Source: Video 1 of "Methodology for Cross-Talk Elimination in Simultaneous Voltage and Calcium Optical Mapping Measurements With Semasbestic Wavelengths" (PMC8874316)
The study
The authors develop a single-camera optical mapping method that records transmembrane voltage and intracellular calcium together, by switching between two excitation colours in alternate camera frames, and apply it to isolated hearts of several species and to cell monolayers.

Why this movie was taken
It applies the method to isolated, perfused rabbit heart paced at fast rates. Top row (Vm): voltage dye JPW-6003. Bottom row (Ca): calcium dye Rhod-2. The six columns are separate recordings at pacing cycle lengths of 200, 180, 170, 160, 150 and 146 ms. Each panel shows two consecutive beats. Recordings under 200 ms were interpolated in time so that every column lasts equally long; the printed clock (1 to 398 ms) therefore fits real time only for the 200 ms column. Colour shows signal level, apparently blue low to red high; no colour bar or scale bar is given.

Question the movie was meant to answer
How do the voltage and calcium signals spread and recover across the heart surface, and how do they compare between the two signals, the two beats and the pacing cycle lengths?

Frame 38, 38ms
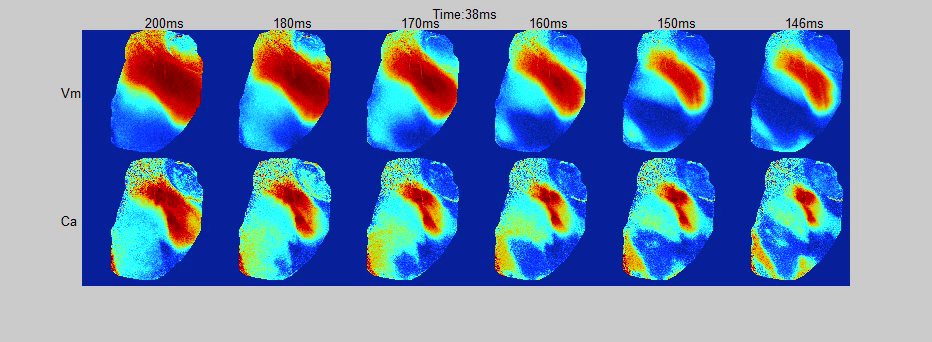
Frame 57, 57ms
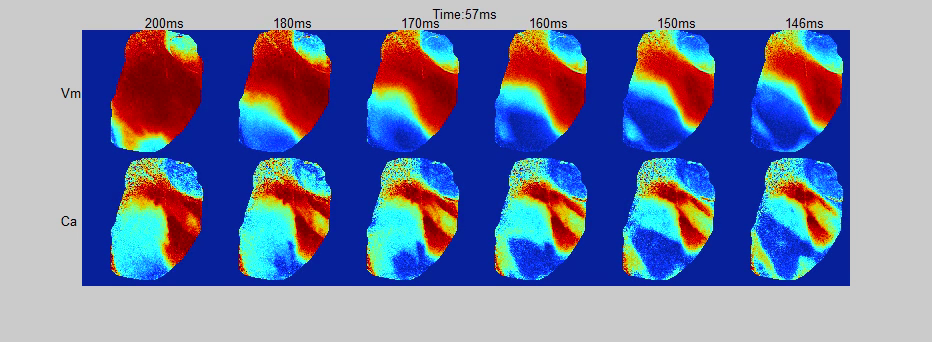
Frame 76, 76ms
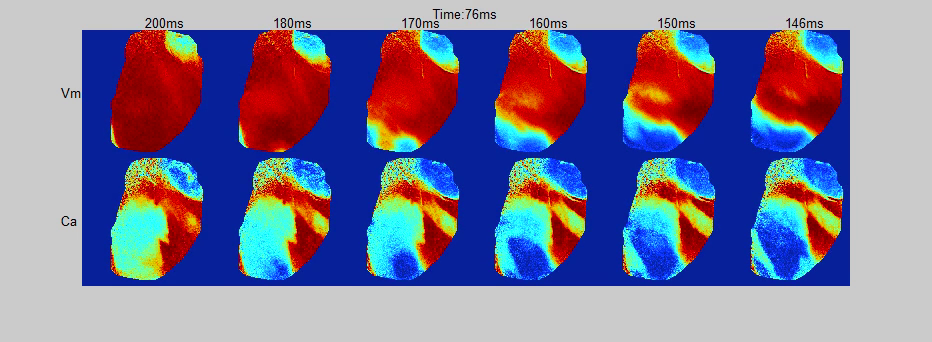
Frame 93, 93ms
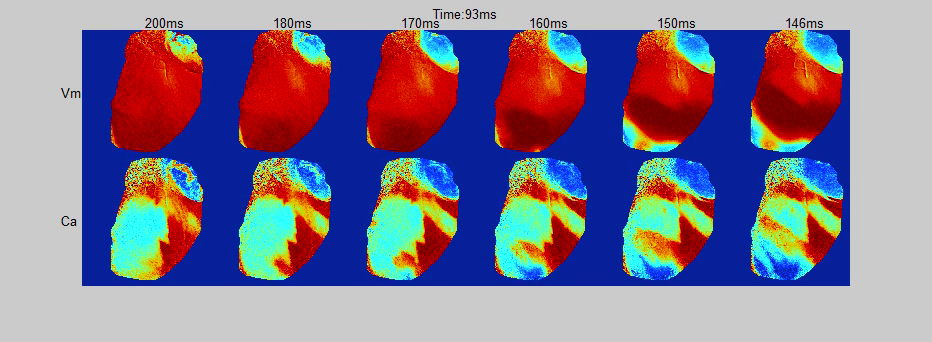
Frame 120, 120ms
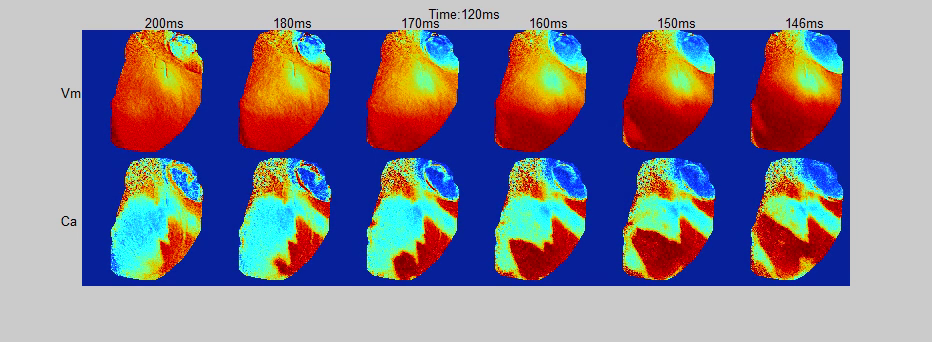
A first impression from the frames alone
Calcium alternans borders run outward from near the pacing site, along propagation, instead of encircling it. Seen: on beat 1 Rhod-2 is strong in a basal limb beside the atrium and in a near-flank streak, and weak in the wedge between them. The wedge points toward the pacing site (frames 46-93). On beat 2 the wedge and the far side are strong, and the basal limb and streak are weak (frames 294-341). Polarity therefore flips several times around the origin among cells that fire early and at similar times, already at 200 ms. Voltage is uniformly high across these borders. Established: nodal lines produced by conduction-velocity restitution are expected mainly across the propagation direction, some distance from the stimulus. Inference: these near-radial borders probably reflect local calcium-cycling instability or fixed regional differences. Fibre-direction conduction or virtual-electrode polarization at the stimulus could also seed them.

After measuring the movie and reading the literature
Calcium alternans borders near the electrode stay put
In one fast-paced rabbit heart, two neighbouring patches near the electrode that fire at nearly the same moment take turns having large and small calcium signals; the upper borders between them cut obliquely across the wave and barely shift as pacing speeds up, while a more distant border moves toward the electrode.

What failed first. The proposed alignment of calcium alternans borders with propagation is not supported: only 1 of 12 angle tests falls below what randomly rotated maps give, and mean angles of 34-48 degrees describe oblique lines. The basal limb does not reverse at the point sampled, at any of six rates; it looked weak because late beat-2 frames were compared with early beat-1 frames. The basal-right corner reverses but adjoins an independently firing atrium. Voltage is not neutral: action potential duration alternates with calcium (r 0.84-0.90). Moving the electrode, reversing the stimulus, mapping fibres or adding hearts could not be done, so cause is untested.

What is seen. In this one heart, at six of six rates, a near streak has its large Rhod-2 transient on beat 1 and the flank beside it on beat 2 (median difference +0.41 and -0.26 at 200 ms, +0.73 and -0.66 at 146 ms). Their activation times overlap, and activation time explains only 15-31% of the pattern. At 200 and 180 ms the activation interval alternates by at most 1 ms in either patch, so conduction restitution is unlikely to have set their opposite phases; at 150-146 ms it does alternate by 2-4 ms.

The upper borders of the streak stay within 1-2 pixels at six of six rates, whereas the distal border, measurable at four rates, moves from row 97 to row 75 toward the electrode. Against a simple fixed border, the lower part of the LV/streak edge vanishes at 150-146 ms.

Video 2, probably the same heart, repeats this weakly. The steepest LV-streak step stays within 5 pixels at eight of eight rates, but its zero line shifts about 4 pixels between 200 and 146 ms and the streak reversal never exceeds -0.12 in the patch. Distal lines again move more.

Inference: local differences in calcium cycling or perfusion hold the near borders (about 50%); self-organised calcium-driven alternans is the main rival (about 30%).

Known work. Source Figure 4A plots rabbit nodal lines that match by eye, and the text does not discuss their angle or stability. Stationary nodal lines in any direction were reported in dog ventricle (PMC3630331), and static, sometimes parallel lines were simulated for calcium-driven alternans (PMC3877395). What remains is a calcium example in rabbit, with near-stationary and migrating borders measured together: a new case of a known kind, of modest interest.

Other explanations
1. Self-organised or history-pinned calcium-driven alternans without fixed tissue differences: about 30%. For: PMC3877395 predicts disordered lines, some parallel to propagation, not moving with rate; strength of the streak reversal differs between the two recording series. Against: LV-streak step recurs at the same place in Video 2.

2. Conduction-velocity restitution alone for the near borders: about 7%. For: distal line migrates; intervals at streak and flank alternate in opposite directions at 150-146 ms (about +2 to +3 vs -2 to -4 ms). Against: no such alternation at 200-180 ms; stationary upper borders.

3. Fibre-direction conduction or virtual-electrode polarization: about 6%, untested. For: streak lies roughly beyond the long-axis end of the early voltage ellipse (inference).

4. Artefact (normalisation, loading, motion, vessel, atrial light): about 7% for streak and flank. Against: opposite-phase transients in traces and APD, from a separate dye, differs with the same sign there in 6 of 6 rates (streak +6 to +18 ms, flank -8 to -23 ms). Residual cross-talk is possible. For the basal limb and basal-right corner, unequal phase and atrial contamination are the likelier reading.

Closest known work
Nearest: PMC3630331 (opened, passages; canine RV, APD): multiple stationary nodal lines exist, can lie in any direction and need not be perpendicular to the pacing site; discusses heterogeneity and pinning. Left as new: calcium in rabbit, and near-stationary and migrating borders measured side by side in one sweep.

PMC5655020 (opened, passages; rabbit Vm/Ca, same group): discordant APD and CaD, sharper Ca lines, Ca alternating at longer cycle lengths, patterns depending on pacing site. Very similar protocol; no orientation or stationarity measure in passages read; figures and movies not viewable here and may show the same thing.

PMC3877395 (opened, passages; simulation): calcium-driven discordant alternans, disordered static lines, some parallel to propagation. Model only.

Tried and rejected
- Alignment with propagation: 1 of 12 tests below the rotated-map range; rejected.
- Basal limb as an opposite-phase region: rejected at the sampled point in 6 of 6 rates after matching phase in the beat.
- Voltage neutral across borders: rejected, though APD zero lines are missing at upper streak rows in 5 of 6 rates.
- All borders fixed: rejected; distal lines move and the lower LV/streak edge is lost at 150-146 ms.
- All borders mobile: rejected for the upper near edges.
- First Video 2 script crashed on the last panel, replaced by a check. APD running past the clip end is undefined in part of the distal LV and excluded.
- My first draft quoted Video 2 flank values at the panel edge (+0.66); patch means are smaller (+0.22).

